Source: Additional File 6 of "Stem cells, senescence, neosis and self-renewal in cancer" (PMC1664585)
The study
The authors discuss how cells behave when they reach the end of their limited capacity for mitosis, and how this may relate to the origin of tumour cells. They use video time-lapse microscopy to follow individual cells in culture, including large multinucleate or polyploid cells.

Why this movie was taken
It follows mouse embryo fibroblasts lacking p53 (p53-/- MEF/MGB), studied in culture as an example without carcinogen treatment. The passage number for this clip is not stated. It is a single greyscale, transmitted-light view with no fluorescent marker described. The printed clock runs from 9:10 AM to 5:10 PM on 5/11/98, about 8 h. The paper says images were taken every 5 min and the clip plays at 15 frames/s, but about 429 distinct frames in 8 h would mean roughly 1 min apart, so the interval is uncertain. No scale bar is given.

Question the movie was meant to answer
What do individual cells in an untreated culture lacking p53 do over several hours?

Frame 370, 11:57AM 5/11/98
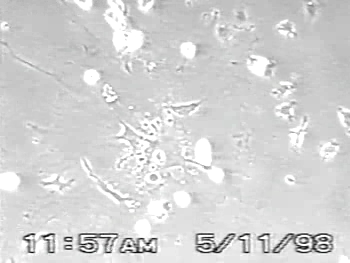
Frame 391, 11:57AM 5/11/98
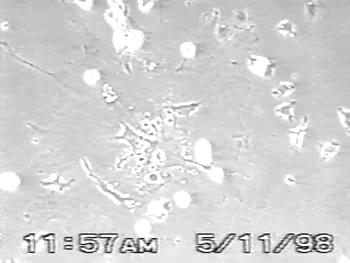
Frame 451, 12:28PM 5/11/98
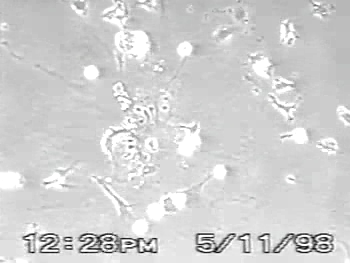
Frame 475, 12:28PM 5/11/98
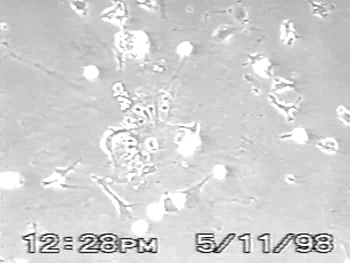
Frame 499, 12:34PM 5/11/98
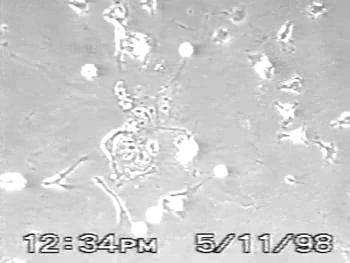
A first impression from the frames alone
The upper bright cell appears to yield a smaller cell: a missed candidate for unequal division or budding. Seen: the large bright body rounds up around 11:50 to 11:57. By 12:28 its left side is frothy while its right side stays smooth and bright. At 12:58 two rounded bodies of unequal size lie side by side with granular material between them. The smaller stays a sphere to about 1:47, turns flat and grey from about 1:59 to 2:30, then becomes a well-outlined angular cell with processes by 3:29. The larger stays bright and grows spikes. Established: rounding, blebbing at the edge, separation and respreading of one product occur in division, and p53 loss is compatible with abnormal division. Inference: rounding, splitting and respreading over this period could be an unequal cytokinesis, cytofission of a large cell, or budding. The notes followed the grey cell but not its origin, and concluded that no birth was seen. Other cells crowd this spot, so a small cell emerging from underneath is a serious alternative.

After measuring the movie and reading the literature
Bright clump parts; no cell birth shown
One bright body that seems to give rise to a smaller cell is more likely a clump of neighbouring cells creeping into view and coming apart, although glare hides the borders and a slow unequal split cannot be ruled out.

The question is whether one bright cell in a p53-null fibroblast culture divides unequally and gives birth to a smaller cell. The decisive tests cannot be run: nuclei and membranes are not labelled, and the supposed parent enters from the border. The test that can be run, for a complete outline of the smaller cell before 11:50, came out partial.

The end of the story is real (1 event). Among 76 distinct images, mostly 6-7 minutes apart, two bright rounded bodies lie side by side from 12:58 to 1:47 with vesicles between them. The left one flattens at 1:53 and later has an angular outline with processes; the right one stays bright and grows spikes.

The beginning does not establish a birth. The 'large cell' touches the upper border in all 24 images from 9:10 to 11:50, while its visible area rises from 418 to 1084 pixels. By 11:07 outlines of other cells are joined to it, and much of it is clipped to white. At 11:38-11:44 the left part already has an outer edge and a foot; at 11:50 dark spots lie between two sides, each with a foot. The left edge then stays put while the right body's outer edge moves about 16 pixels. The left sphere, about 14 pixels, matches isolated rounded blobs (median 15.3); the right one, about 19-21, is at the top of their range.

Some measurements go the other way. The bright path between the two sides is unbroken until 12:03 and then weakens gradually, reaching 21-22 grey levels above background at 1:35-1:47. At 11:57 the outline looks like one body. Neighbours under glare would do this, and so would a slow fission.

One control pair shows how misleading the glare can be: a sphere and a ringed cell, separate at 11:19, look like one bright body at 11:25. In Additional File 4, one division runs from sphere to bar to two similar cells. That sequence is absent here, but this does not exclude an unusual fission.

The source paper labels the clip spontaneous neosis and gives 5-minute recording; its only figure is a cartoon. The passages read do not describe this event. Later work on giant-cell budding used single-cell cloning to exclude aggregates.

I judge the apparent birth to be a clump coming apart under saturated glare (about 70%), with unequal division of the bright body about 15%. What is seen is the parting; the cells' separate origin is inferred. The claim covers this one event, not the culture.

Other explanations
1. Unequal cytokinesis, cytofission or budding of the bright body (about 15%). For: unbroken brightness to 12:03 and gradual parting, two unequal bodies joined by strands, later spreading of one. Against: left edge and foot at 11:38-11:50; no furrow encircling a cell or midbody seen at 6-min steps (0 of 1 event); parting takes nearly 2 h, long for ordinary cytokinesis (established knowledge), though not for traction-driven fission. Nuclei not visible.

2. The left cell is the lower end of the upper-left elongated cell, which pinched off between 12:28 and 12:46 (about 10%). For: a continuous bright strip at 12:34. Against: overlap looks the same, and the left part is already a crescent at 12:09.

3. A hidden cell emerging from beneath or inside another (about 5%). For: clipping could hide it. Against: the left part is at the outer edge when first seen.

A frothy third or dying cell may supply the granular column in any of these; nothing identifies its membrane.

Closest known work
Nearest: PMC1664585 (opened, passages): same movie and culture, claims neosis; does not single out this event in what I read.
PMC8334289 (opened, passages): time-lapse of irradiated 4T1 giant cells said to yield small Raju cells; it used single-cell cloning to exclude aggregates, the ambiguity that remains here.
PMC4089188 (opened, passages): review of budding and asymmetric division of giant cancer cells; not p53-null MEF.
PMC11394378 (opened, passages): commentary on neosis; does not describe this cell in what I read.
PMC3208627, PMC3248137 (abstracts only): p53 loss and multipolar mitosis of tetraploid cells.
Left as new: nothing biological; only the note that this candidate is ambiguous in this clip.

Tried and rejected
Clump footprint as a conservation test: the mask filled the box, rejected. Raw area is not a conservation test either, since cells enter from the border. First drift measurement failed (NaN), redone in a check. Width waist at 10:32 (24-21-25 px): too small to count as two cells. Saddle test: does not show a separate border before 12:09, and clipping caps it; in the control pair the seeds at 10:15-10:27 and after 11:19 may fall in one body, so those values are not used as proof. Blob sizes used only where the bodies are cleanly separated.

